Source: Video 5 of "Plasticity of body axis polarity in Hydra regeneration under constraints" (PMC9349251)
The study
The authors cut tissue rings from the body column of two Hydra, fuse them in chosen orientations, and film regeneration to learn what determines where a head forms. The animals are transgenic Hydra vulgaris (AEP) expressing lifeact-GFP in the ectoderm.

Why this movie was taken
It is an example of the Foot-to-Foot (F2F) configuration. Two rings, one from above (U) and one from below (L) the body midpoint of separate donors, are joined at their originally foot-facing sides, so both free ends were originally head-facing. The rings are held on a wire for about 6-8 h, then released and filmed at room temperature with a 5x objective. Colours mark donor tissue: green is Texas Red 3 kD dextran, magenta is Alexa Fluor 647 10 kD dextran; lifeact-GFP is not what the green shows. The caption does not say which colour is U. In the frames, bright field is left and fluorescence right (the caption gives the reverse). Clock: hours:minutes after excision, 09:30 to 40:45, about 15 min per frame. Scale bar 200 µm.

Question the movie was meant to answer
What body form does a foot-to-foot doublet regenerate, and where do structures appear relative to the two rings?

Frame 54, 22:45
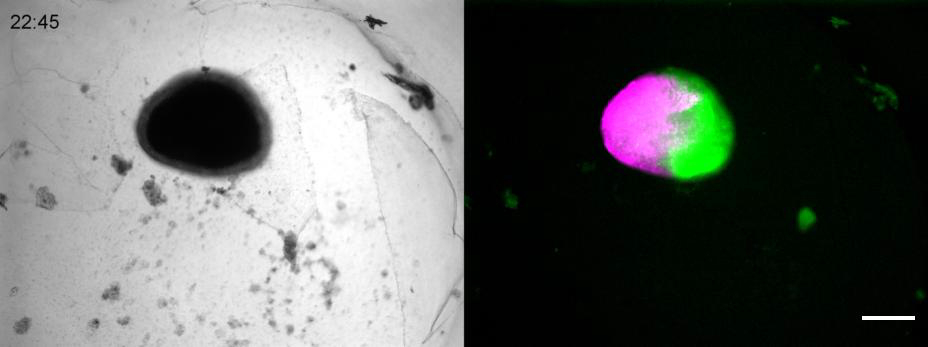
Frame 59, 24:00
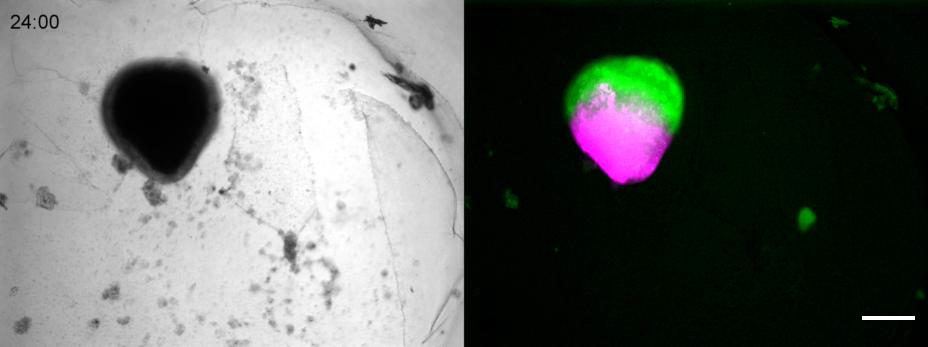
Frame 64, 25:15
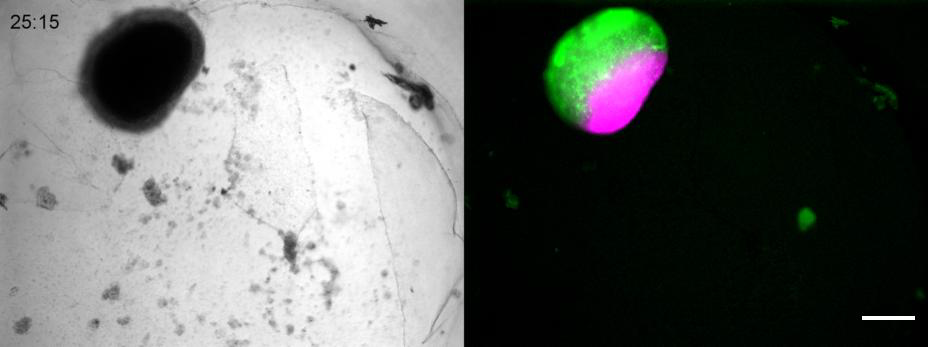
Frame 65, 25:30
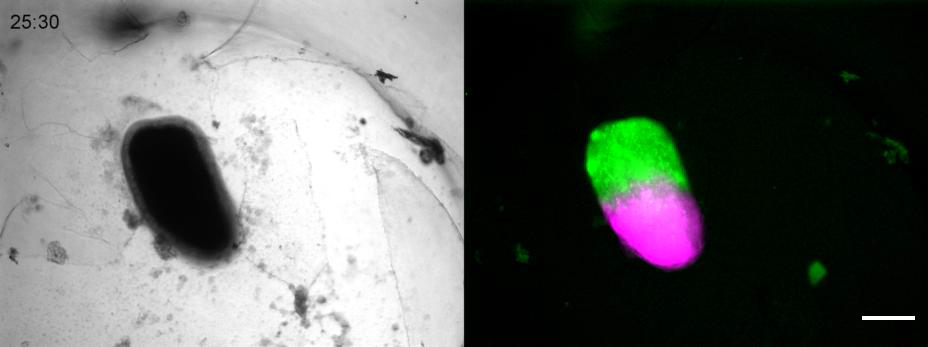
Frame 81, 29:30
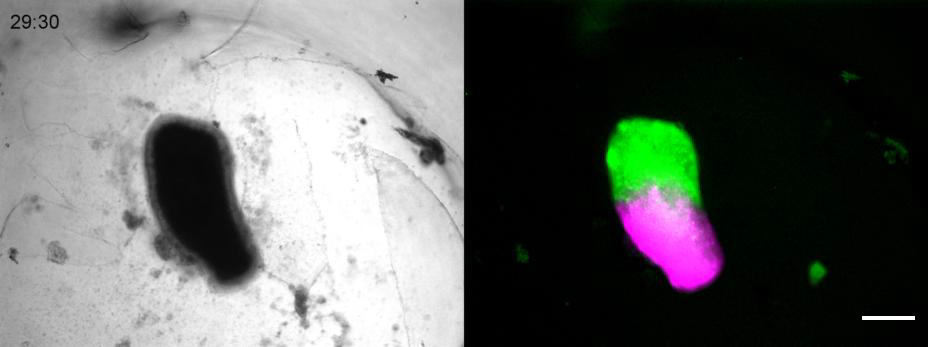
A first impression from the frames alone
Rolling and travel stop within one or two frames, at a field re-centring, more than 6 h before the nub. Seen: the doublet travels and turns until 25:30, then stays nearly in place with the same seam face in view for about 15 h. The debris pattern also jumps by roughly 0.2-0.3 mm between 25:15 and 25:30, so the field was re-centred just then, a confound the notes do not raise. An earlier re-centring before 22:45 did not stop movement, which weakens a purely stage-related cause. Established: basal disc cells secrete adhesive. Inference: the Texas Red pole may have begun to adhere, an early functional sign of foot fate and polarity reversal in that ring. Alternatively, the body was nudged into the debris beside its Alexa 647 flank.

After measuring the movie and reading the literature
Hydra graft stops rolling, but not foot-first
One fused pair of Hydra rings abruptly stopped wandering and turning about 6-7 hours before its head showed, close to a shift of the microscope field, but the end opposite the future head kept sliding, so attachment by that tip does not explain the stop, whose cause remains unknown.

A foot-to-foot Hydra doublet wanders and rolls in its well until about 25:30 after excision, then nearly stops. The first reader saw this correctly. Measured against settled debris, typical movement falls from 60-148 um to 15-28 um per 15 minutes, and axis turning from 12-15 to 2-6 degrees. The same dye face stays in view. The change point lies at frame 67, one or two frames after a field shift, and survives block shuffling. The head nub is clear near 32:15, so a lead of over six hours is right. This is one event in one doublet.

The proposed meaning, that the Texas Red end began to adhere as a foot, is not supported. An adhering tip should stay put while the body stretches. It slides outward with each extension (slope -0.33, CI -0.41 to -0.27) and still does so to the end of the movie (-0.30). The seam is nearly still at first. The same measure recognises anchored feet in late Videos 2, 3 and 4, with slopes near zero. The Alexa 647 tip is not pinned either.

The doublet behaves as a body lying on, or weakly held by, its middle. Resting quietly needs no foot: 2 of 5 other movies, Videos 4 and 6, begin with quiet runs of 23 and 18 frames. Against calling it ordinary, the quiet here is the longest of the six movies, 43 steps below 60 um. Debris may help, but the touching clump hardly moves with the body.

The field shift is a weak suspect. One of two shifts in this movie preceded a stop, and none of three candidate shifts in Videos 1 and 3 did. The doublet moved 278 um during the shift, but 5 of 54 earlier unprovoked steps were as large, and 3 of the 7 largest had a similar direction. Coincidence is therefore quite possible. Attachment under the Texas Red half, away from its tip, also remains open: the least-moving level later drifts toward that half, although unequal stretching would do the same. A side view and foot staining just after the stop are needed; neither can be run here.

The paper does not report the stop in the text read. Fig. 3D shows this doublet at 9, 26 and 41 h, with the head on the upper ring. Foot genes reportedly rise by 12 h in H. vulgaris, so early foot fate itself would be no surprise. The arrest is real, its cause untested, its interest low.

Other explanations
(1) Texas Red tip adhering as an early foot, the reader's inference (about 5%). FOR: Texas Red is the L ring, which did not make the head; basal disc cells secrete adhesive. AGAINST: the tip slides from 25:45 to the end. The same measure finds late anchored feet in 3 of 3 movies with a normal foot (slopes 0.02, -0.08, 0.05, all intervals spanning zero). No footprint or disc is discernible at that end in bright field, but resolution is low. 
(2) Off-tip adhesion under the Texas Red half (about 18%). FOR: the least-moving axial level shifts from about 0.5 (frames 66-79) to about 0.3 from the Texas Red end (97-126); persistence to the end of the movie. AGAINST: greater elongation of the head half gives the same drift; contact cannot be seen. 
(3) Alexa 647 flank pinned by debris (about 5%). FOR: debris adjoins it. AGAINST: that pole moves as much or more (0.61-0.69), and the clump hardly follows. 
(4) Intrinsic change in body shape or muscle activity (about 17%). FOR: strong elongations follow (frames 80-81, 100). AGAINST: lengths in 66-79 overlap those before; Videos 2, 3 and 4 become more mobile with age. 
(5) Tracking or display artefact: excluded by debris registration.

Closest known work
Nearest opened: PMC9349251 (source) and PMC8872179 (related Hydra regeneration study, opened in passages). Both treat tissue movement and rotation as a nuisance damped with soft gel, in the same type of well; neither passage reports or times a spontaneous stop. What is left as new is only one timed stop in one doublet, with no cause. PMC12748876 (opened, passages): footless H. oligactis cannot stick to surfaces; foot genes rise by 12 hpa in H. vulgaris; onset of sticking not timed in what I read. PMC9589958 (opened, passages): basal disc adhesive in intact animals. PMC5080974 (abstract only): basal-disc adhesive genes. Five searches returned no paper timing such a stop.

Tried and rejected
Field drift as the cause of apparent stopping: rejected. Jolt at the re-centring as main explanation, my earlier preference: downgraded, because only 1 of 2 jumps here and 0 of 3 elsewhere preceded a stop, and the 278 um move is within normal behaviour. 'Quiet spells in 3 of 5 movies': narrowed to 2 of 5 with a fixed 60 um threshold; Video 2 reaches only 7 steps below 60 um, though 22 below 100 um. Video 2 frames 49-84 as a replicate of foot-side arrest: foot-pole slope 0.22 (CI 0.08-0.34), intermediate, neither fixed nor freely sliding, and its debris is thick. Early Videos 4 and 6 cannot test pole fixity: slope intervals are wide (e.g. -1.06 to 0.55). Chance lull: unlikely by plain and block shuffles. Debris flush: not seen. Frames 46-53 are clipped and unreliable. One Video 3 jump (frame 66) registered poorly (0.07).

